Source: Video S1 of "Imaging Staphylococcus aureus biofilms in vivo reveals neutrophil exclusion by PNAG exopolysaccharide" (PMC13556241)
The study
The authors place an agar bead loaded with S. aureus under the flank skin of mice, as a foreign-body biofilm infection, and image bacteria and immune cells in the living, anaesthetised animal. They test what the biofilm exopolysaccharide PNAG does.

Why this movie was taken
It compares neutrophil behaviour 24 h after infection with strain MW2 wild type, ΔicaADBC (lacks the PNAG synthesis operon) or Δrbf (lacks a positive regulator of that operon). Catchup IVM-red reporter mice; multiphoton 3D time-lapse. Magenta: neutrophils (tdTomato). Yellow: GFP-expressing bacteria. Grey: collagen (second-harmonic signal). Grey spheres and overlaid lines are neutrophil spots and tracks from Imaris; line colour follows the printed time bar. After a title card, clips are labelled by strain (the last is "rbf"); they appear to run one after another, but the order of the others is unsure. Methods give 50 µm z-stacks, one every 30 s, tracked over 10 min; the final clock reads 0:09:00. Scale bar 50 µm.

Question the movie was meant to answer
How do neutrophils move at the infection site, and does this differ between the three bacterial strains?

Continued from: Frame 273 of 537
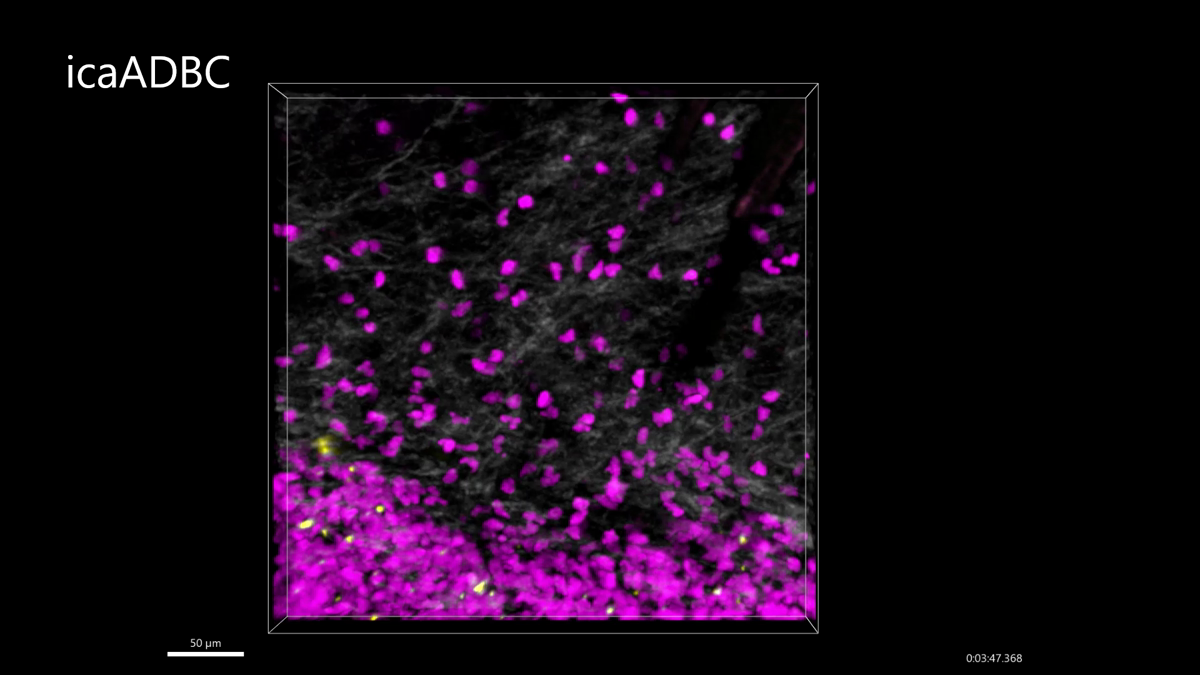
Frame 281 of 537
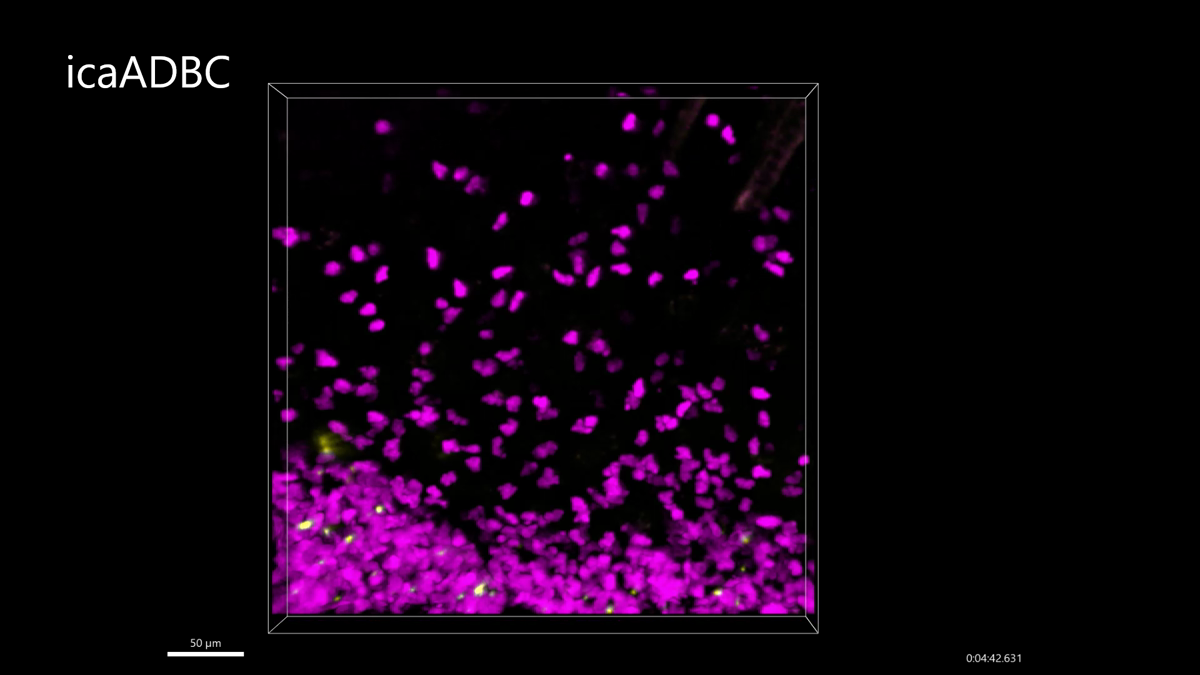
Neutrophils in the collagen beside the ΔicaADBC infiltrate keep crawling slowly and changing shape. Over 55 s, some stay put while several followable cells advance about 3-6 µm, with rounded cells becoming elongated. About twice as many outer cells gain ground toward the infiltrate as lose it, averaging only about 1 µm per minute inward, so the modest bias proposed earlier persists even over this short interval.

With GFP viewed alone midway through, bacteria appear as many small, separate foci almost confined to the infiltrate, including weak ones that neutrophil signal had masked. Neutrophils are thus packed around dispersed bacterial clusters that hold position, still consistent with anchorage or retention in phagocytes; axial blur probably stretches them, so they need not be chains.

The marginal focus persists, blurred, without disappearing, which weakens the earlier suggestion of phagocytic breakup. The tubular structure gives signal in both the GFP and tdTomato channels, making an autofluorescent hair likelier than a vessel. Collagen is merely undisplayed again.

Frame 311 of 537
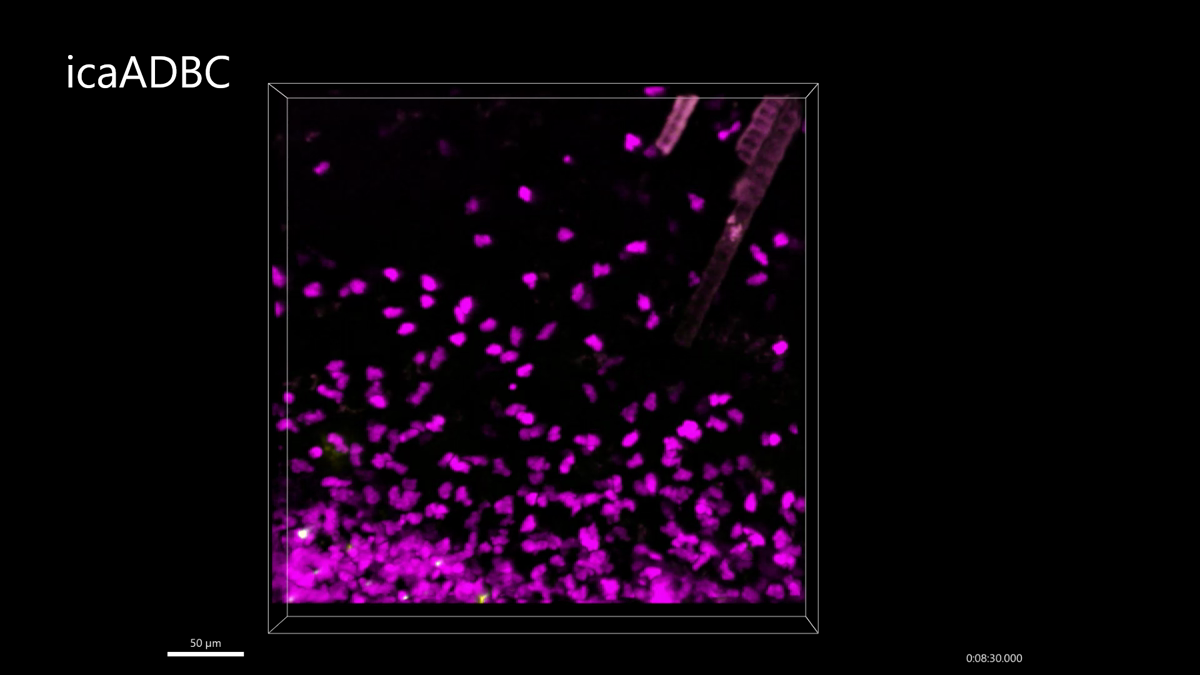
Neutrophils around ΔicaADBC bacteria keep crawling through the collagen, many with a modest inward component. Over 3.8 minutes, two neighbours travel about 16-20 µm along the infiltrate's border (4-5 µm per minute), two others move inward about 13-17 µm, and one far from the bacteria stays put. Tissue drift of about 5 µm adds to the inward travel, but about half the outer cells still gain ground once it is subtracted, and fewer than a fifth retreat. Near the margin, an arc of neutrophils compacts into a bright cluster about 15 µm across after 7 minutes, perhaps through brief contact or local LTB4 signalling, although overlap could mimic this.

The packed infiltrate loosens into separate cells and many foci fade as the hair, with its ladder-like internal structure, comes into view. At 7:33 nearly all bacteria vanish and the infiltrate thins abruptly, yet by 8:01 the brighter foci and many of the cells are back in place. Killing or dispersal cannot reverse within one stack, so this was a jump in imaged depth on top of a slower drift. The brightest foci persist, still consistent with retained bacteria.

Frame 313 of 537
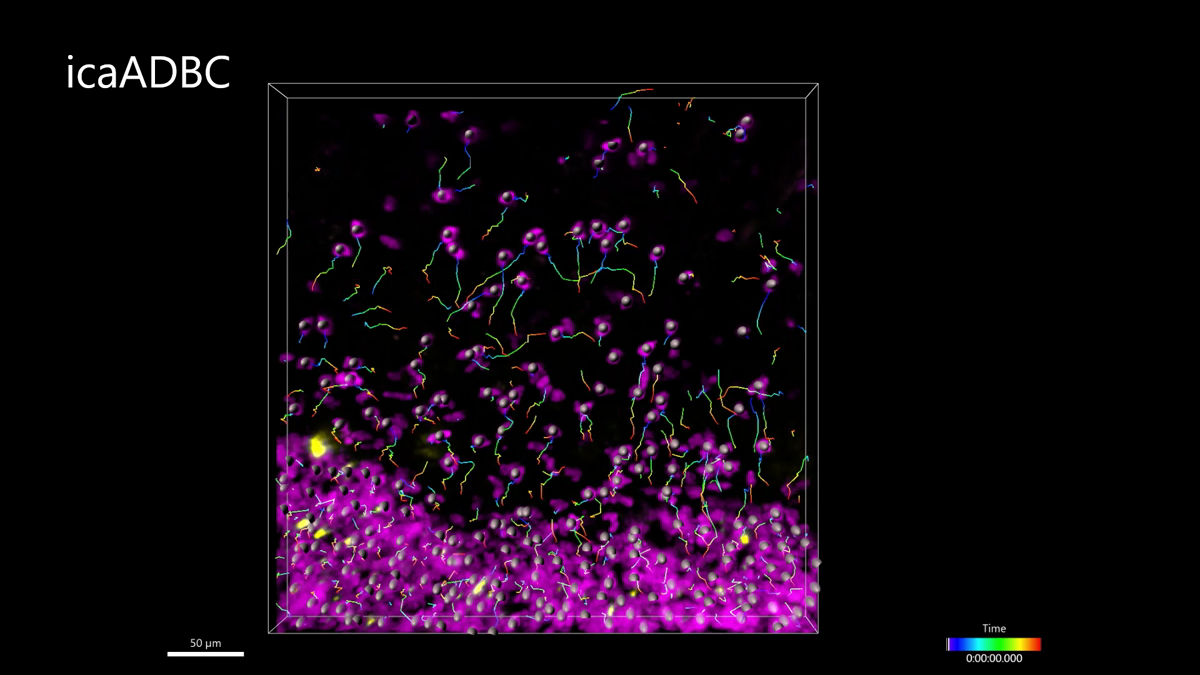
Neutrophils outside the ΔicaADBC infiltrate migrate toward it and slow somewhat as they near it, so neither approach nor slowing requires PNAG. The clip has restarted with whole-recording tracks. In the collagen, many run fairly straight for about 20-50 µm, their early ends farther from the bacteria and late ends nearer. A few cross the infiltrate's loose margin, though overlap in depth could mimic entry.

The roughly 5 µm tissue shift can explain only part of these paths, and some neutrophils still move sideways or away. A moderate chemotactic bias, probably toward bacterial peptides, complement C5a or LTB4, fits best.

Within the infiltrate, most tracks are short and kinked, suggesting engagement with bacteria or crowding, although lost detection as depth drifted would also shorten them. Confinement is incomplete: crawling near the margin falls only from about 5 to 4 µm per minute, and some inside tracks extend beyond 10 µm. Outside, the two strains' tracks overlap in length and shape; a modest difference in speed remains possible.

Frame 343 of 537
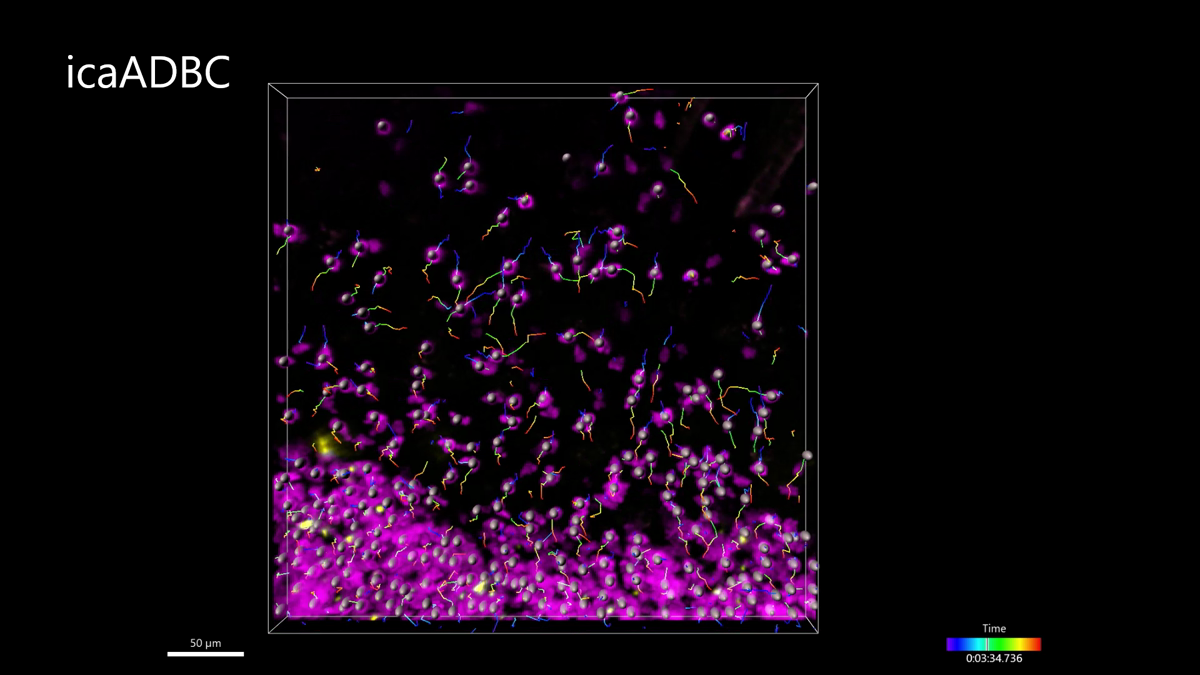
Neutrophils outside the ΔicaADBC infiltrate crawl toward it efficiently without bacterial PNAG. Over 3.6 minutes, three well-separated cells advance about 22, 22 and 29 µm inward (roughly 6-8 µm per minute); these are among the fastest, and most outer cells make net progress of only about 2-5 µm per minute. Bacterial foci that stay visible hold position meanwhile, so drift cannot explain this travel, and a moderate chemotactic bias is better supported. The response is still mixed: one cell backs away about 11 µm and another barely moves. Several inward paths run nearly parallel. The collagen fibres seen earlier in this clip mostly cross that direction, so a shared gradient or relayed LTB4 signal is likelier than guidance along fibres.

Inside the infiltrate, neutrophils make little net progress, consistent with engagement or crowding. Part of its margin opens into separate cells, mostly in the last minute or two, while two foci fade and the hair appears. This is the same recording replayed, so depth drift remains likelier than dispersal or killing.

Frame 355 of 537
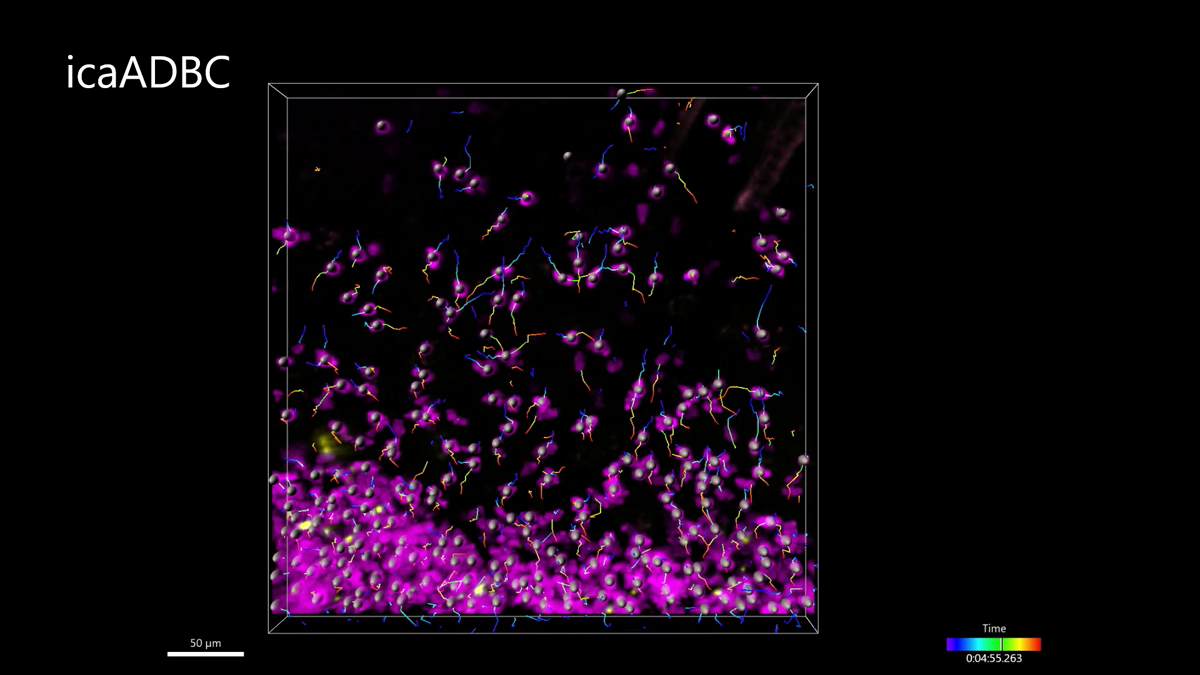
Neutrophils near ΔicaADBC bacteria keep crawling, many with an inward component, while others pause or move sideways. Two 30 s stacks separate this view from the last. In that minute, two well-separated cells advance about 6-8 µm toward the infiltrate (roughly 6-8 µm per minute), another moves sideways by about 6 µm, and several stay within 2 µm. Single cells may therefore alternate between crawling and pausing, as amoeboid cells often do. One neutrophil appears far from the bacteria where its track begins mid-recording, probably entering the imaged depth.

With tdTomato hidden midway, the infiltrate proves full of kinked tracks, most only a few micrometres long but about one in eight extending beyond 10 µm, so some cells there still travel. They include areas without visible GFP and do not obviously converge on single foci. Touching bacteria is thus probably not the only cause of slowing; crowding or signals shared among neutrophils, such as LTB4, could contribute, although dim bacteria may be missed and tracking in packed cells is uncertain. The brighter bacterial foci hold position, still consistent with anchorage or retention in phagocytes, so this brief interval reveals neither dispersal nor killing.

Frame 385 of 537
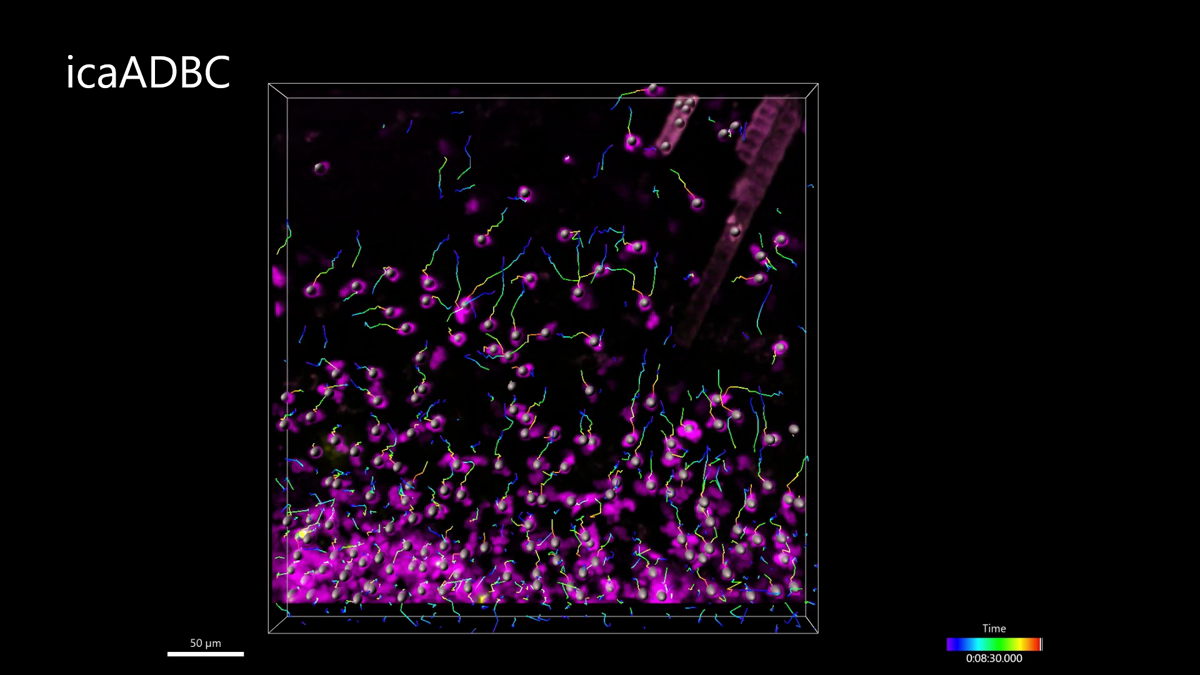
Neutrophils near ΔicaADBC bacteria sustain their crawling into the later part of the recording. Over about 4 minutes of stacks, two separate cells in the collagen each advance about 27 µm, with both inward and sideways components, and another about 20 µm (roughly 5-7 µm per minute). One moves about 19 µm almost entirely sideways, and one barely moves. The brighter bacterial foci shift about 5 µm inward, so tissue movement adds a little, but cannot explain these paths. PNAG loss therefore leaves persistent, partly directed migration intact, probably guided by bacterial peptides or LTB4.

The packed infiltrate opens into separate cells and several foci fade as the hair comes into view. At 7:36 almost all foci disappear and the infiltrate thins sharply, but the brighter foci and the denser packing are back at 8:03. Together with the absence of any wave of outward tracks, this reversal identifies a change in imaged depth, not dispersal or killing. Some spots now lie on the hair itself and are probably autofluorescence, which could be miscounted as slow neutrophils.

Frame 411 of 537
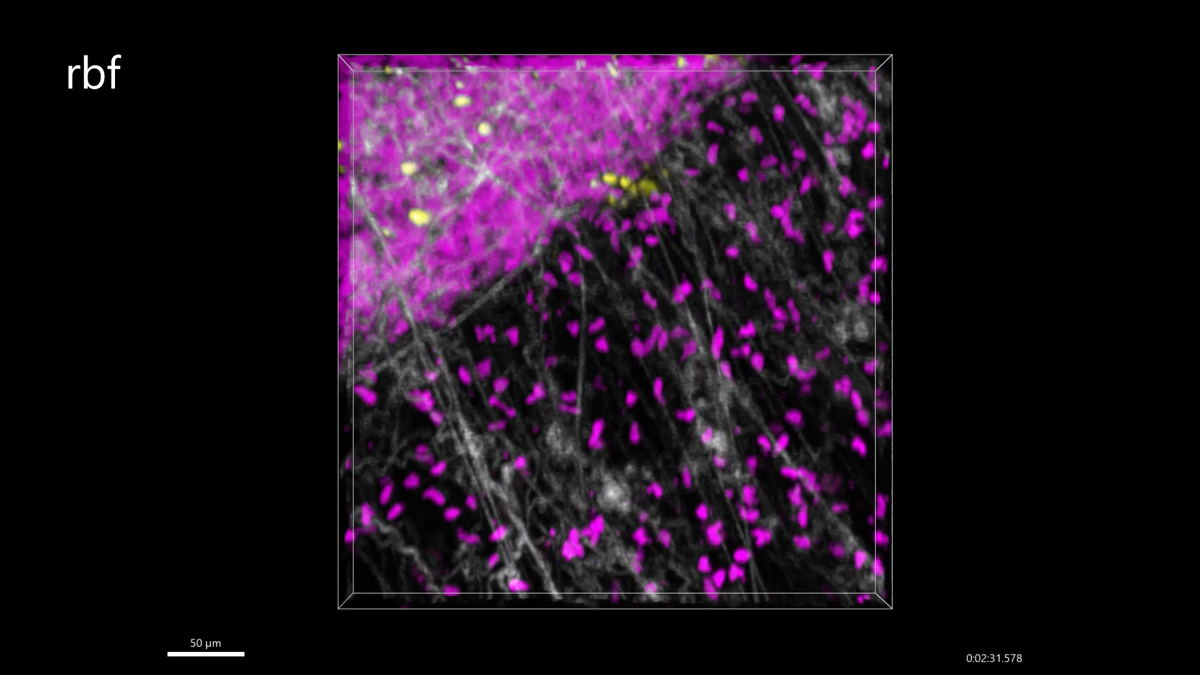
Neutrophils have also built a dense infiltrate around Δrbf bacteria, so an intact PNAG regulator is not required for recruitment by 24 h. The packed mass spans up to about 150 µm in this field and ends rather sharply along a collagen strand, with many separate neutrophils beyond it. Over 2.5 minutes these cells change shape and position while the fibres stay fixed, so they are crawling by amoeboid movement. About half gain ground toward the infiltrate and only about one in ten retreats, for a mean inward drift near 2 µm per minute, which points to a moderate chemotactic bias. Many fibres run in roughly the same direction as the paths and could guide them.

Bacteria form rounded foci up to about 12 µm within the infiltrate and a chain-like group about 40 µm long at its edge, where neutrophils crowd. They hold position, consistent with anchored aggregates or retention in phagocytes.

Around 2.1 minutes most foci and part of the infiltrate vanish, then return within one stack. That can only be a brief depth shift, which shows how drift can mimic killing or dispersal, as I inferred for the other strains.

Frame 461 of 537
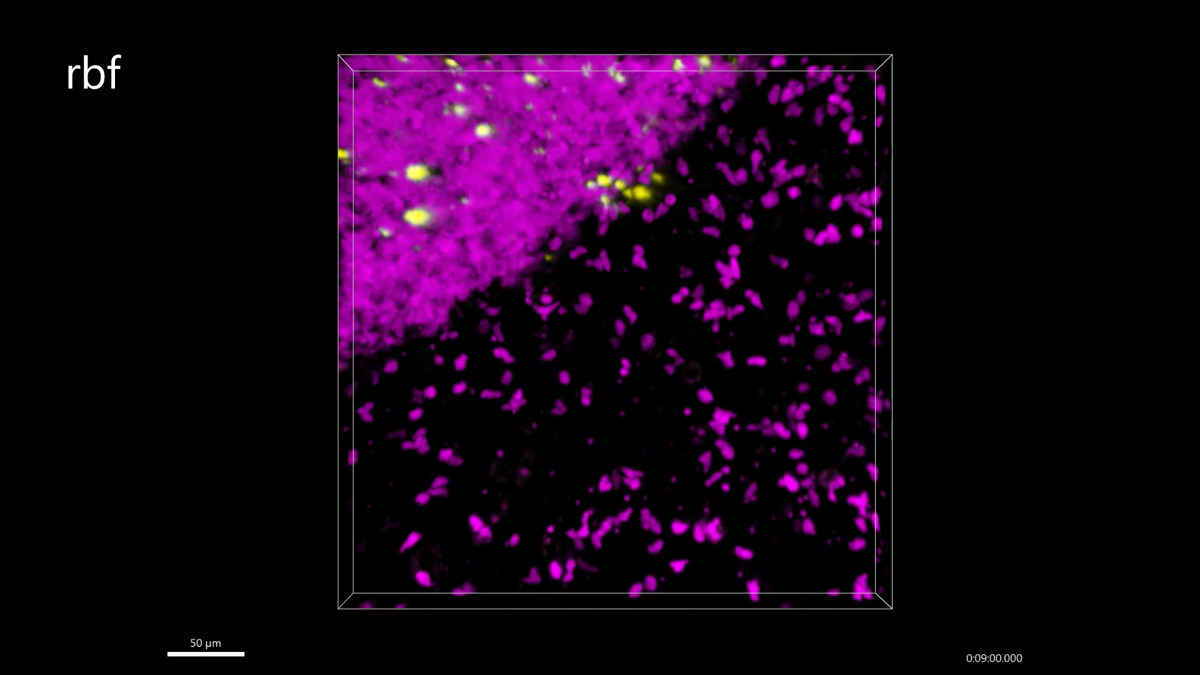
Neutrophils beside Δrbf bacteria keep crawling through the tissue toward the infiltrate, which largely stays in place with its bacteria. About half the outer cells gain ground inward and about one in seven retreats; typical speed along the path is near 5 µm per minute, and net progress near 3. Elongated, bent and lobed cells mix with compact ones in similar proportions throughout, as expected when actin-rich fronts repeatedly push cells through gaps in the matrix.

A loose group far from the bacteria forms a string-like cluster near 8 minutes, then partly separates; transient contact or local LTB4 signalling is possible, as is overlap. Small tdTomato-positive specks become about twice as numerous among the cells from around 3.5 minutes, perhaps membrane left by crawling neutrophils, fragments of dying ones, or cell parts entering the imaged depth.

The infiltrate shows no mass departure. Its larger bacterial foci and marginal chain persist, again fitting anchorage or retention in phagocytes. One focus roughly doubles in brightness from about 6 minutes while its neighbour does not; an aggregate entering the imaged depth is likelier than growth in minutes.

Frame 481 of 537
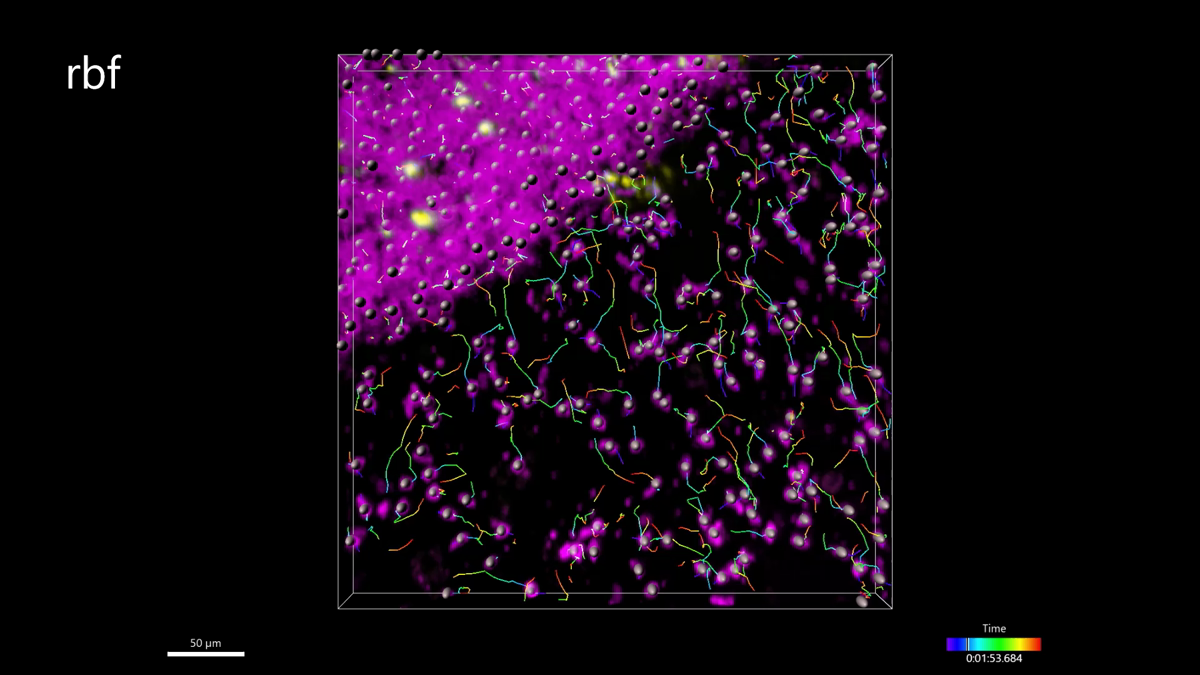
Neutrophils outside the Δrbf infiltrate migrate mostly toward it and make little net progress inside, so neither behaviour needs normal Rbf control of PNAG. The recording has restarted with whole-recording tracks. Many outside paths run about 20-60 µm, often fairly straight, with late ends nearer the infiltrate, and in the first 1.9 minutes some cells leave inward segments roughly 10-15 µm long. The moderate chemotactic bias is therefore sustained, probably toward bacterial peptides, C5a or LTB4. Many paths approach obliquely and nearly parallel, in the general direction of the collagen fibres seen earlier, so matrix may also steer them, while other cells turn sideways, loop or barely move.

Within the infiltrate, tracks are mostly under about 10 µm, also away from visible bacterial foci, which favours crowding or shared signals alongside direct engagement, though linking packed cells is unreliable. The foci hold position. By eye, the pattern outside is alike in all three strains; modest differences in speed would need quantification.

